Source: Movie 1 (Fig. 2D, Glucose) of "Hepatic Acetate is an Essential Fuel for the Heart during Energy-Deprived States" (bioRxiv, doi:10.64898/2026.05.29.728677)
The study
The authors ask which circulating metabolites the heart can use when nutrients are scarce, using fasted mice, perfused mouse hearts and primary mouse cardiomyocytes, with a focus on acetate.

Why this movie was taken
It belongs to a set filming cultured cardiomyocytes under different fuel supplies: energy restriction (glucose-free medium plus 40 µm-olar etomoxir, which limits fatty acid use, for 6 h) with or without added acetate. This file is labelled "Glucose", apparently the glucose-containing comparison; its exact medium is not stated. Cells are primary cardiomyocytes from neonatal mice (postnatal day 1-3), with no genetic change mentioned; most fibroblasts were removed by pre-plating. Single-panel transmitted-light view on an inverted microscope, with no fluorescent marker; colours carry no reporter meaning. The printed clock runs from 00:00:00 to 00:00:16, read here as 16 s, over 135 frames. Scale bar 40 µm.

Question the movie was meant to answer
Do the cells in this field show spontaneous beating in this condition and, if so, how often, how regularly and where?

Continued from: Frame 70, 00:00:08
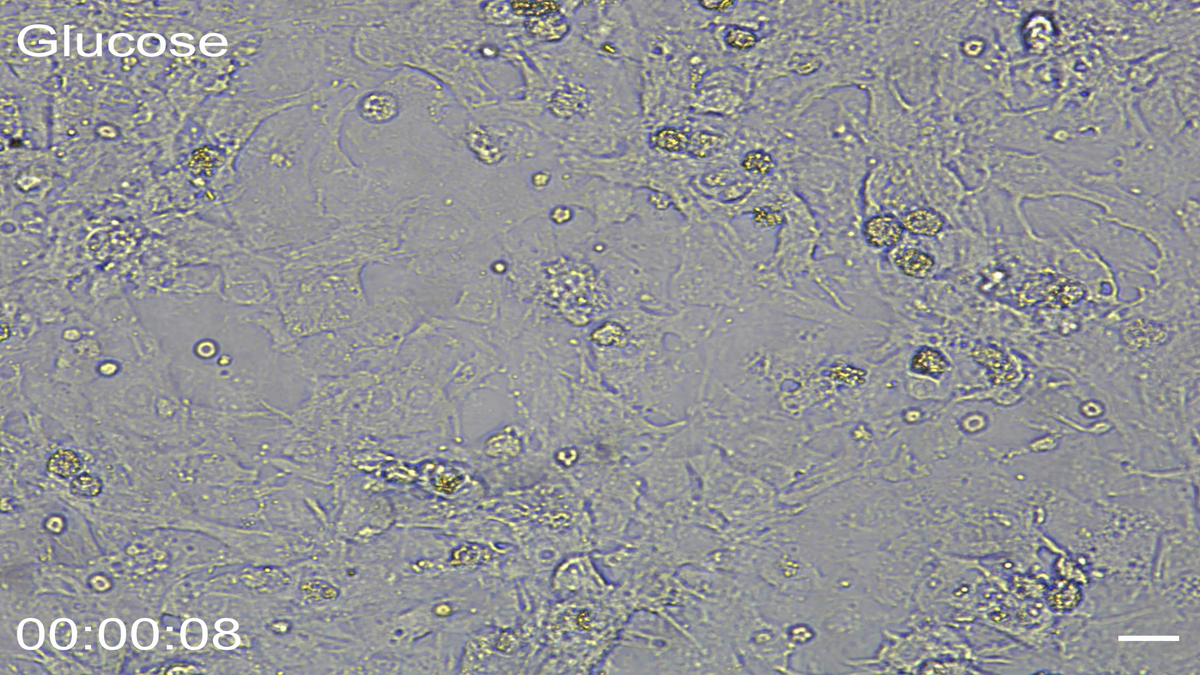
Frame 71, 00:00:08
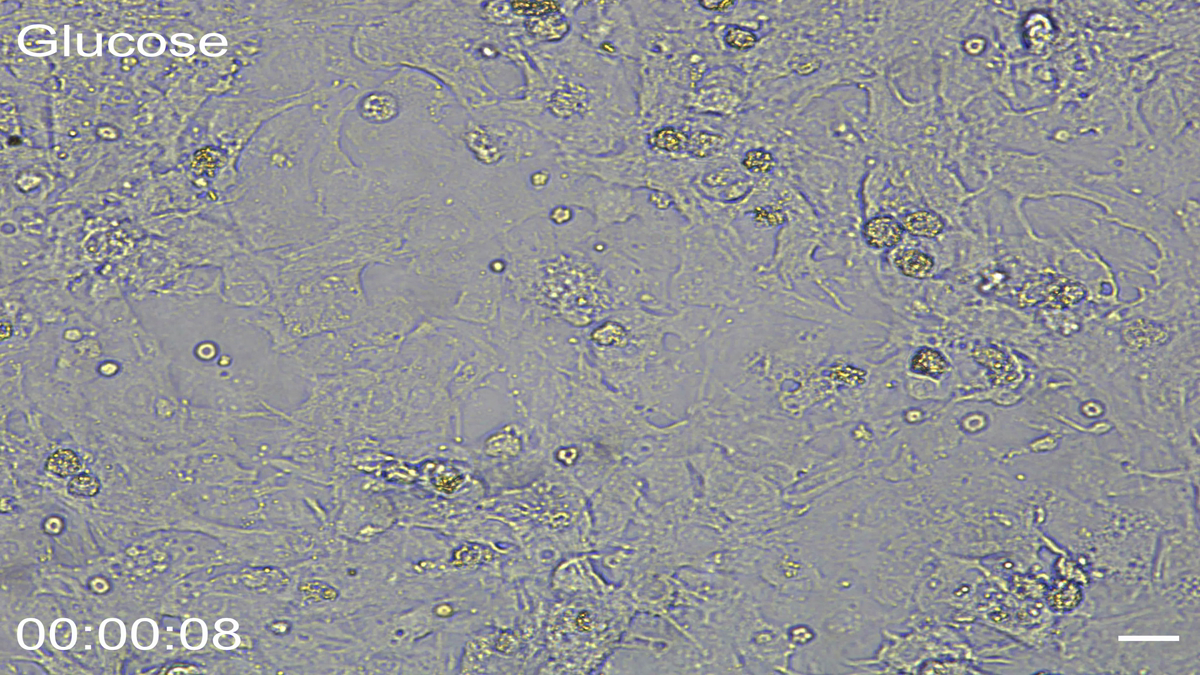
The myocytes relax fully in this one step. The granular cluster above the smooth patch slips back by about 1.7 µm, the strap-like cells right of centre by 2.6 µm and the paired rounded cells at lower left by about 1 µm. The right-hand trio follows by half a micrometre.

The cells return to the same resting length as after earlier beats, apart from a slow drift of the whole field. No residual shortening is building up, as it might if calcium were left in the cytosol or cross-bridges failed to detach. With beats still about 0.3 s apart, the system looks regular and complete in each cycle. A sharper surface texture accompanies some pulls, but it is displacement and return that identify them.

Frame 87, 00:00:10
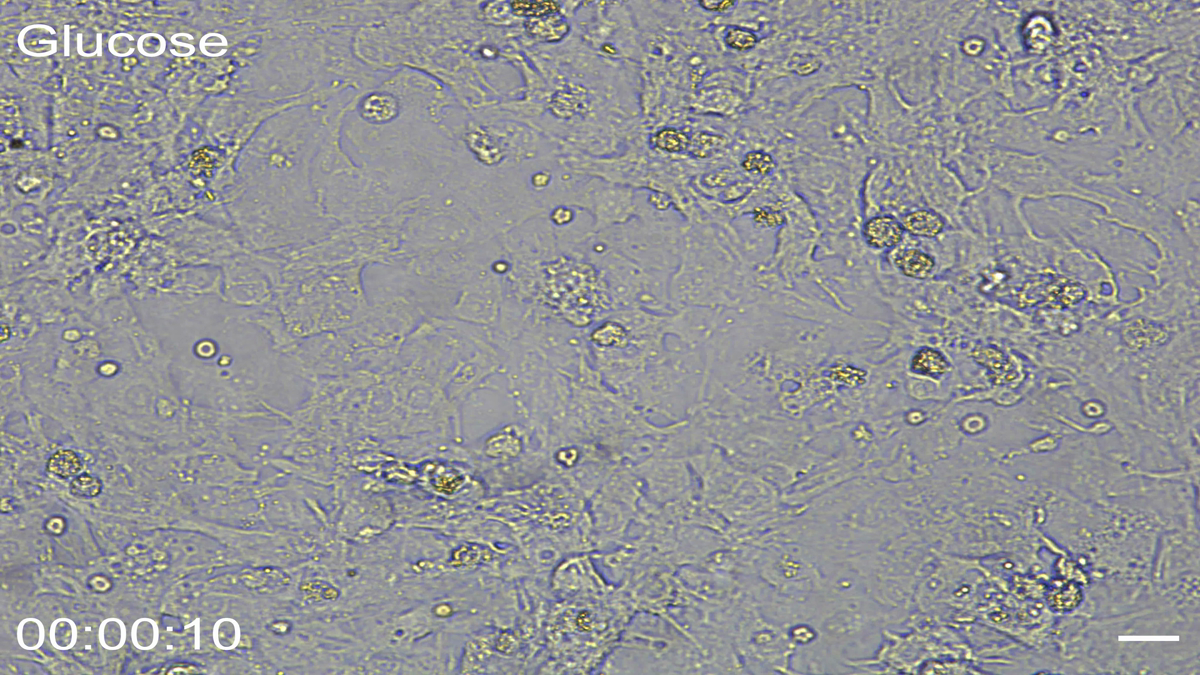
The myocytes beat about seven times in the two seconds up to ten seconds, and the last pull is under way as the interval ends. The spacing stays near 0.29 s, with no pause. Some twitches are caught near their peak, with the strap-like cells right of centre displaced by about 3 µm; others only near their start or end, which makes them look weak. In the last beat the strap-like cells again lead, and the granular cluster above the smooth patch moves mainly a frame later.

Even spacing suggests a dominant pacemaker, or a group locked together by coupling, that reaches threshold reliably each time. The same order of movement from beat to beat suggests that excitation takes a similar route. The timing error of any one beat is a few hundredths of a second, so small natural variation would be hidden.

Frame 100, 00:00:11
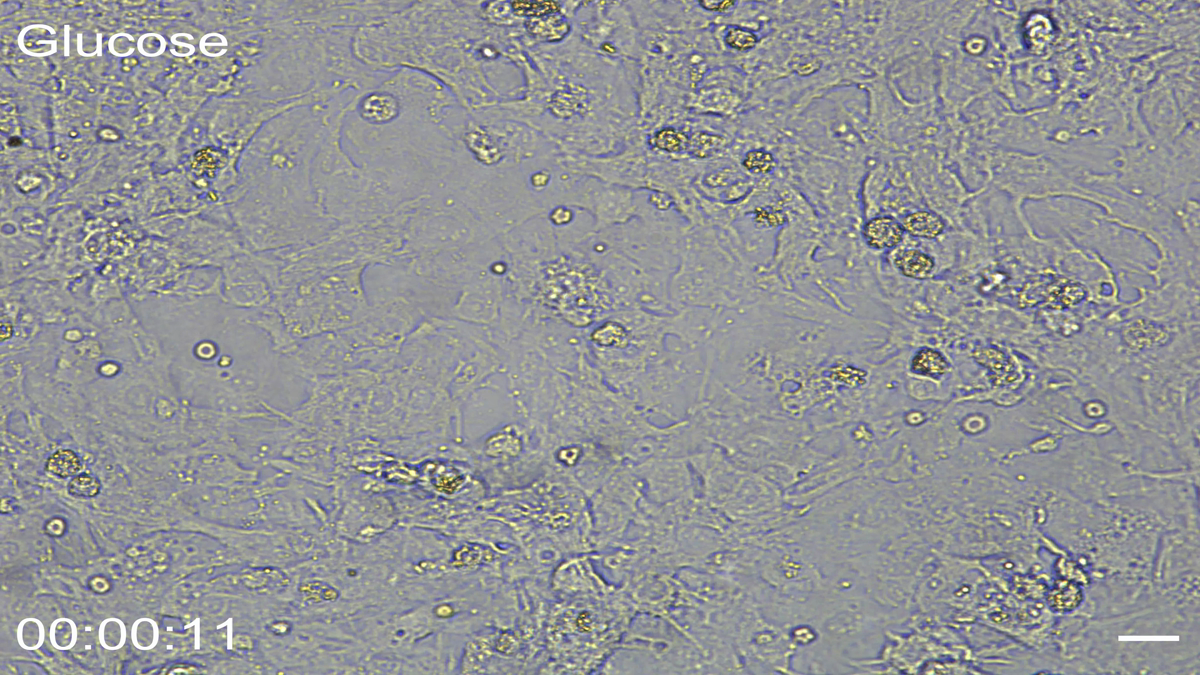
The left-hand myocytes relax, then the layer contracts about five more times before resting at the end of the interval. The granular cluster above the smooth patch does not stay pulled in for long: between pulls of about 1 µm it returns to rest within a frame or two. The paired rounded cells at lower left follow by about 1 µm and the strap-like cells right of centre by about 3 µm.

The rapid return suggests that cytosolic calcium falls quickly after each release, so there is no sign of slow clearance or prolonged cross-bridge cycling. Comparing moments a few frames apart could create the impression of a held contraction, because successive pulls can be sampled while the rests between them are skipped. The pace remains close to 3.5 beats per second, and the layer keeps its spread shape.

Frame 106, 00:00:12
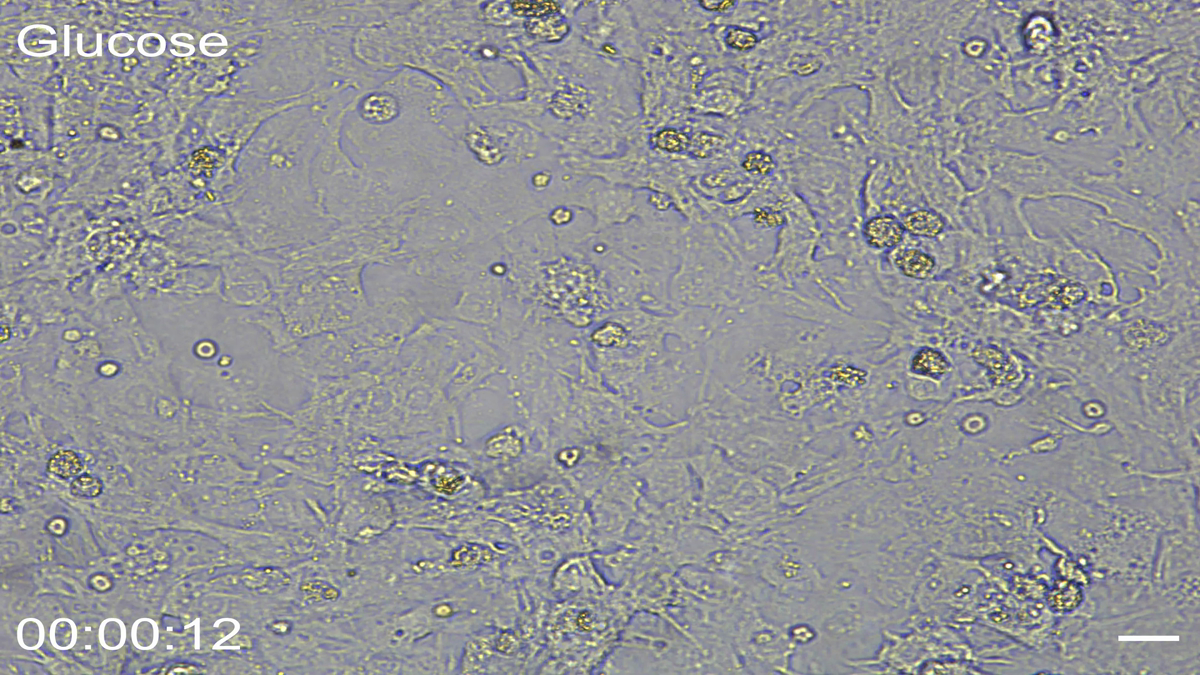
The myocytes contract three times in this interval, the last still near its peak at the end. The strap-like cells right of centre pull in by about 3-4 µm each time. The granular cluster above the smooth patch moves by about 1 µm and the paired rounded cells at lower left by 0.5-1 µm. Cells elsewhere move in other directions, and the right-hand trio by about half a micrometre. Between pulls all are at rest.

The beat-to-beat interval is still near 0.29 s, so neither the pacemaker nor conduction shows clear slowing. Pacemaker current and calcium cycling must be bringing the leading cells to threshold at a nearly constant rate. That is what a well-coupled, fuelled culture would do, but a steady rate alone does not show which fuel supports it.

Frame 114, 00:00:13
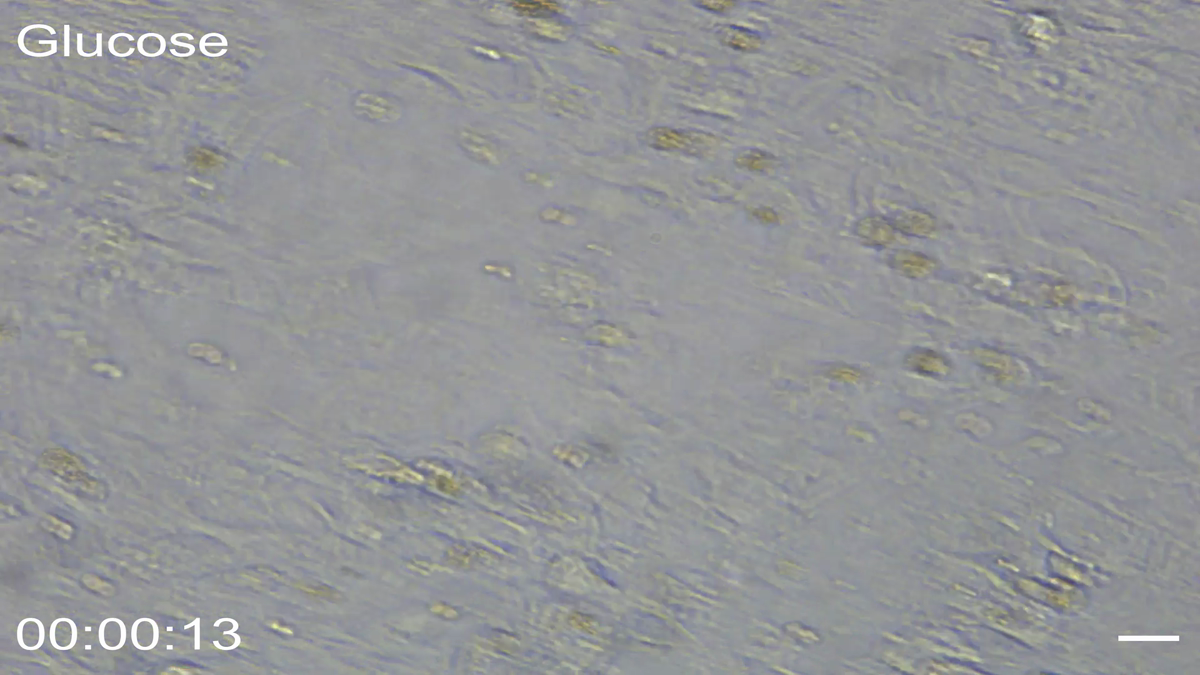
The myocytes relax and beat on normally until the whole culture is shaken at the end of this interval. Pulls come at about 12.8 and 13.2 s, each followed by recoil, and another is under way at about 13.4 s as smearing begins over part of the field. The granular cluster above the smooth patch shifts by about 1 µm each time and the strap-like cells right of centre by 1.5-3 µm.

The final change is not a contraction. Attached cells, rounded cells, bare patches and the right-hand trio all smear along one diagonal by roughly 10-20 µm. Contracting myocytes pull toward local centres by a few micrometres, so the dish, stage or camera was probably knocked. The contrast in direction and size supports local shortening as the cause of the earlier beats. The cells are probably still beating, but recoil cannot be read through this motion.

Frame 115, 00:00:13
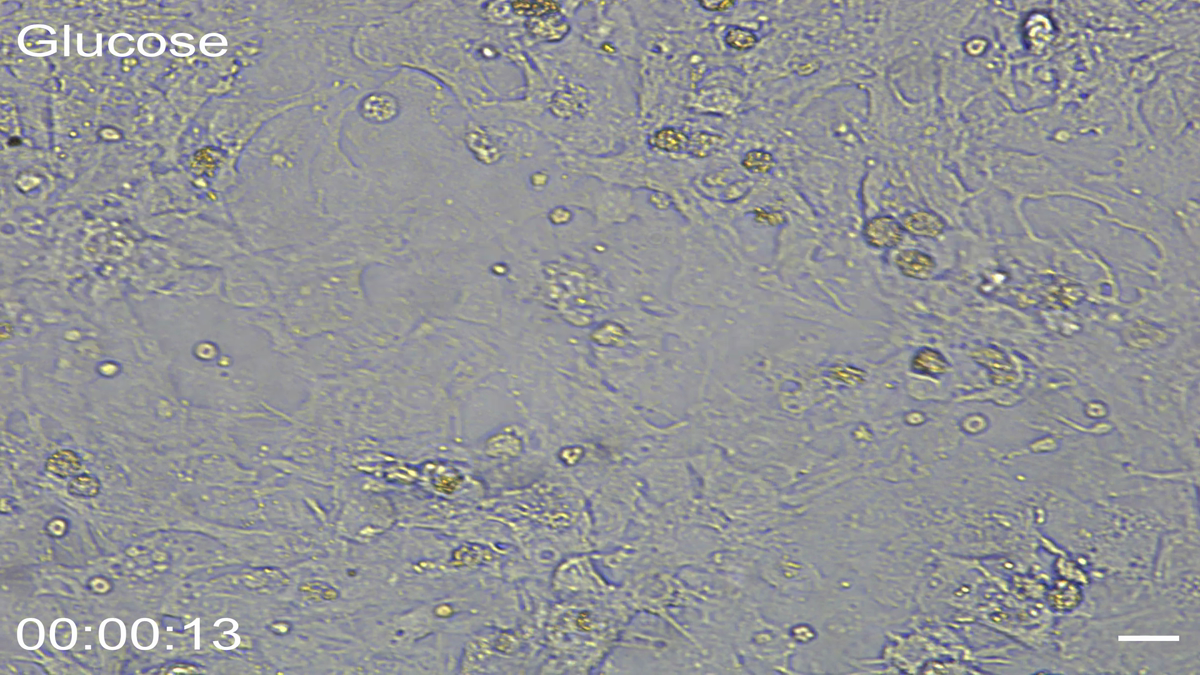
The culture settles straight after the knock, and no contraction can be cleanly separated from it in this one step. The right-hand trio, the paired rounded cells at lower left and the granular cluster above the smooth patch are back within about a micrometre of their resting positions. The strap-like cells right of centre are still displaced by about 1.4 µm, which could be leftover motion or the edge of a pull. A brief shake with return fits better than a lasting move of dish or stage.

The spread cells keep their thin edges and processes, so their adhesions held. The rounded cells also stay in place, which suggests they are at least partly attached, though a short shake may produce little fluid shear. In murine cultures, stretch and release each briefly raise the beat rate (PMC9541716), so a change of pace after this could be mechanical, although a shake is not the same as stretch.

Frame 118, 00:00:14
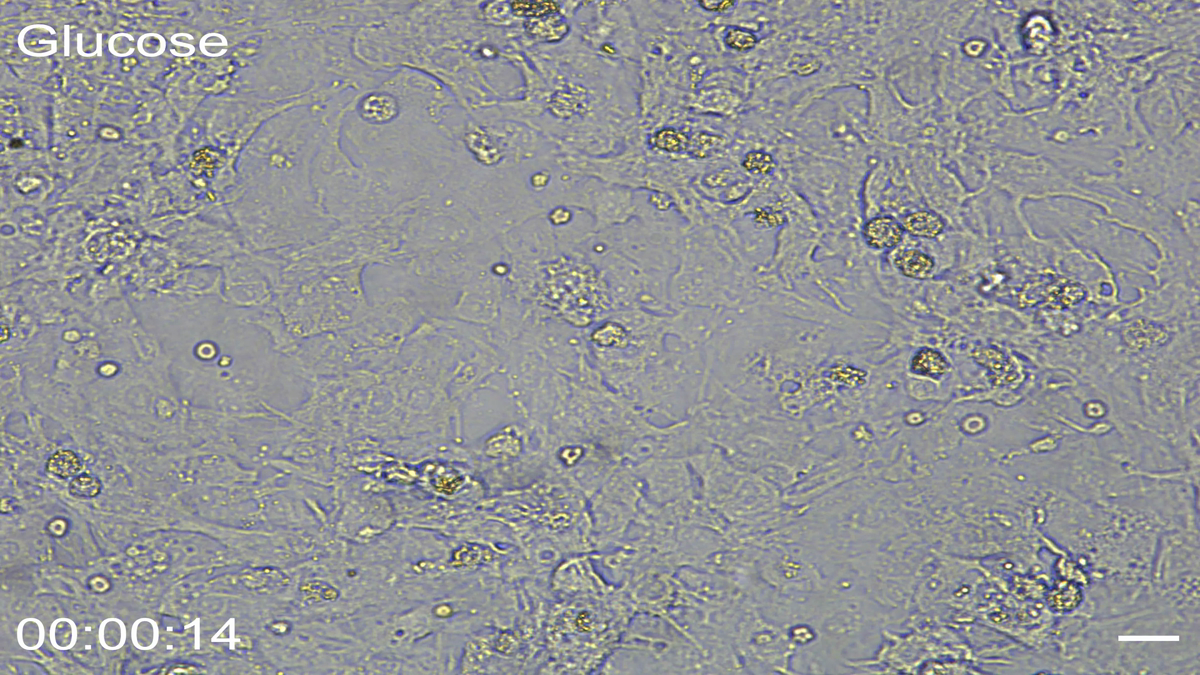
The myocytes resume a recognisable beat after the knock. They are almost at rest as the picture steadies, fully at rest at about 13.9 s, and partly shortened at about 14.0 s. The granular cluster above the smooth patch moves by about 0.6 µm, the strap-like cells right of centre by 0.8 µm and the paired rounded cells at lower left by 0.4 µm. The pull is small because it is caught early or late in the twitch.

Sharper texture cannot count as shortening here, because detail also sharpens in cells that hold position as the image recovers. Displacement is the better evidence. This pull falls about two ordinary intervals, 0.6 s, after the one that was under way as the shake began. The shake therefore did not obviously reset the pacemaker, though one beat between was lost in the blur. The pacemaker group and its coupling evidently survived.

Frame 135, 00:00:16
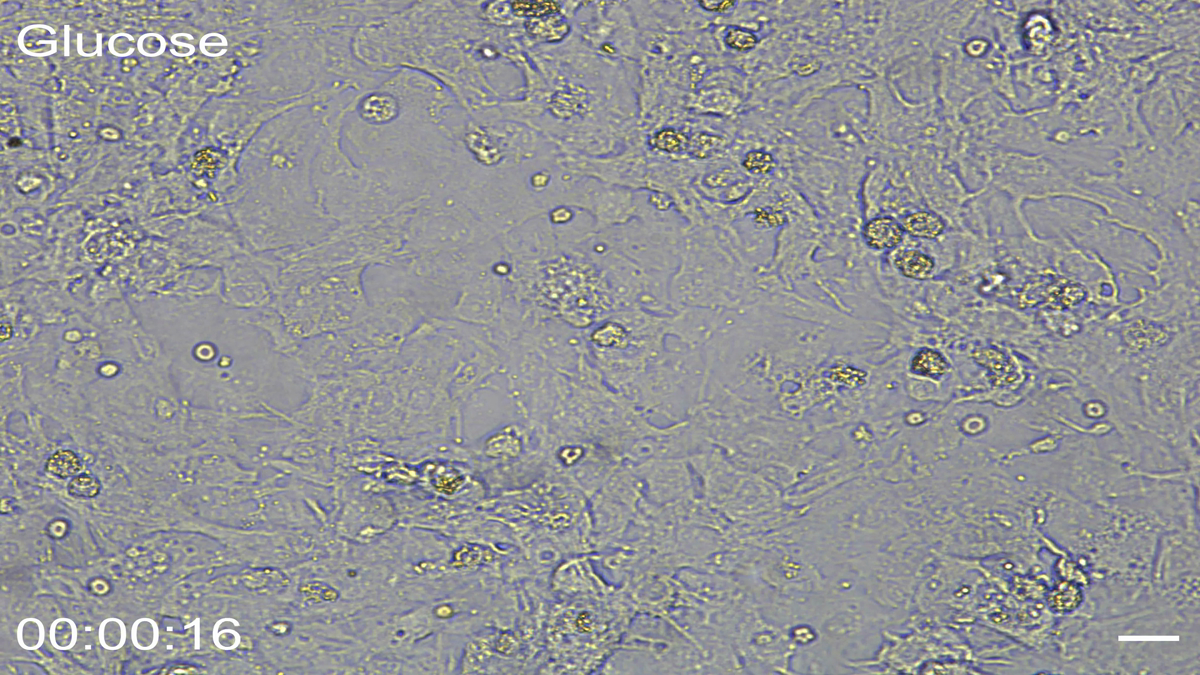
The myocytes relax and then beat seven more times in the last two seconds, ending at rest. The strap-like cells right of centre again pull in by about 3 µm at their strongest, and the granular cluster above the smooth patch and the paired rounded cells at lower left by about 1 µm. The right-hand trio shifts by about half a micrometre. Spacing remains near 0.29 s, so the shake caused no lasting change that can be measured.

About 55 beats can be recognised in 16 s, some only at the edge of a twitch, close to 3.5 per second or 210 per minute. Apart from one longer gap in the first second and the blurred moments, the rhythm is regular within the timing error. Probably one pacemaker group drives a broad coupled layer. Repeated full relaxation suggests calcium clearance keeps up at this rate; this field alone cannot show that glucose sustains it.

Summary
The neonatal cardiomyocytes in this attached layer beat quickly and regularly from the first second to the last. In such cells generally, depolarisation admits calcium, the sarcoplasmic reticulum releases more, sarcomeres shorten, and SERCA and sodium-calcium exchange then restore rest. Gap junctions spread the excitation, and ATP powers both shortening and recovery.

Each twitch lasts somewhat over a tenth of a second, so it occupies only one or two frames and is easily taken for flicker. The strap-like cells right of centre shorten most, by about 3-4 µm. The granular cluster above the smooth patch, the cells around the right-hand trio and the paired rounded cells at lower left move by about 0.5-1.5 µm, in different directions, and return fully after each beat. A shake at about 13 s hides about one beat; the same rhythm follows it. There is no contracture, and recoil fits working calcium clearance, which was not measured.

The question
Yes, spontaneous beating is clear. About 55 beats are recognisable in 16 s, close to 3.5 per second or 210 per minute. The mean interval is 0.28-0.29 s at the start, middle and end, with a scatter of about 0.03 s that is mostly timing error. The exceptions are one longer gap, about half a second, near the start and the moments lost in the shake. More than half of the field moves measurably, and nearly all of it at this one rate; bare patches and the flat area at lower right barely move. Because twitches are short compared with the frame spacing, a true rate near 4.8 per second would give similar frames. The steeper onset than decay favours 3.5.

Other films in the set give context, one field each. Two other glucose films beat at about 3.2 and 3.4 per second, and the film with etomoxir plus acetate at about 2.2. The etomoxir film shows no field-wide beat, only slow, sub-micrometre twitches in one patch. This fits beating that depends on fuel, but one field each cannot prove it, and nothing here measures glucose use.

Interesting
1. Upper-left tissue moves slightly after the strap-like cells and the tissue to its right, probably by about 0.03 s. Slow conduction through patchy coupling is likely, but different twitch shapes or line-by-line camera readout could contribute, and the order would reverse if the faster rate were true. My confidence is moderate. Fast voltage or calcium mapping, with connexin 43 staining, would test it.

2. The shake does not obviously reset or quicken the rhythm, whereas stretch and release briefly raise the beat rate in murine cultures (PMC9541716). The shake may simply not have strained the cells. I am fairly confident of the unchanged interval, less so of the reason. Controlled stretch during high-speed filming would test it.

3. The small rounded body below the left-hand pair creeps about 5 µm relative to the layer without returning, while the granular trio stays with the layer. The body is probably loosely attached or debris. I am fairly confident of the drift. Gentle washing and a viability dye would test attachment and death.

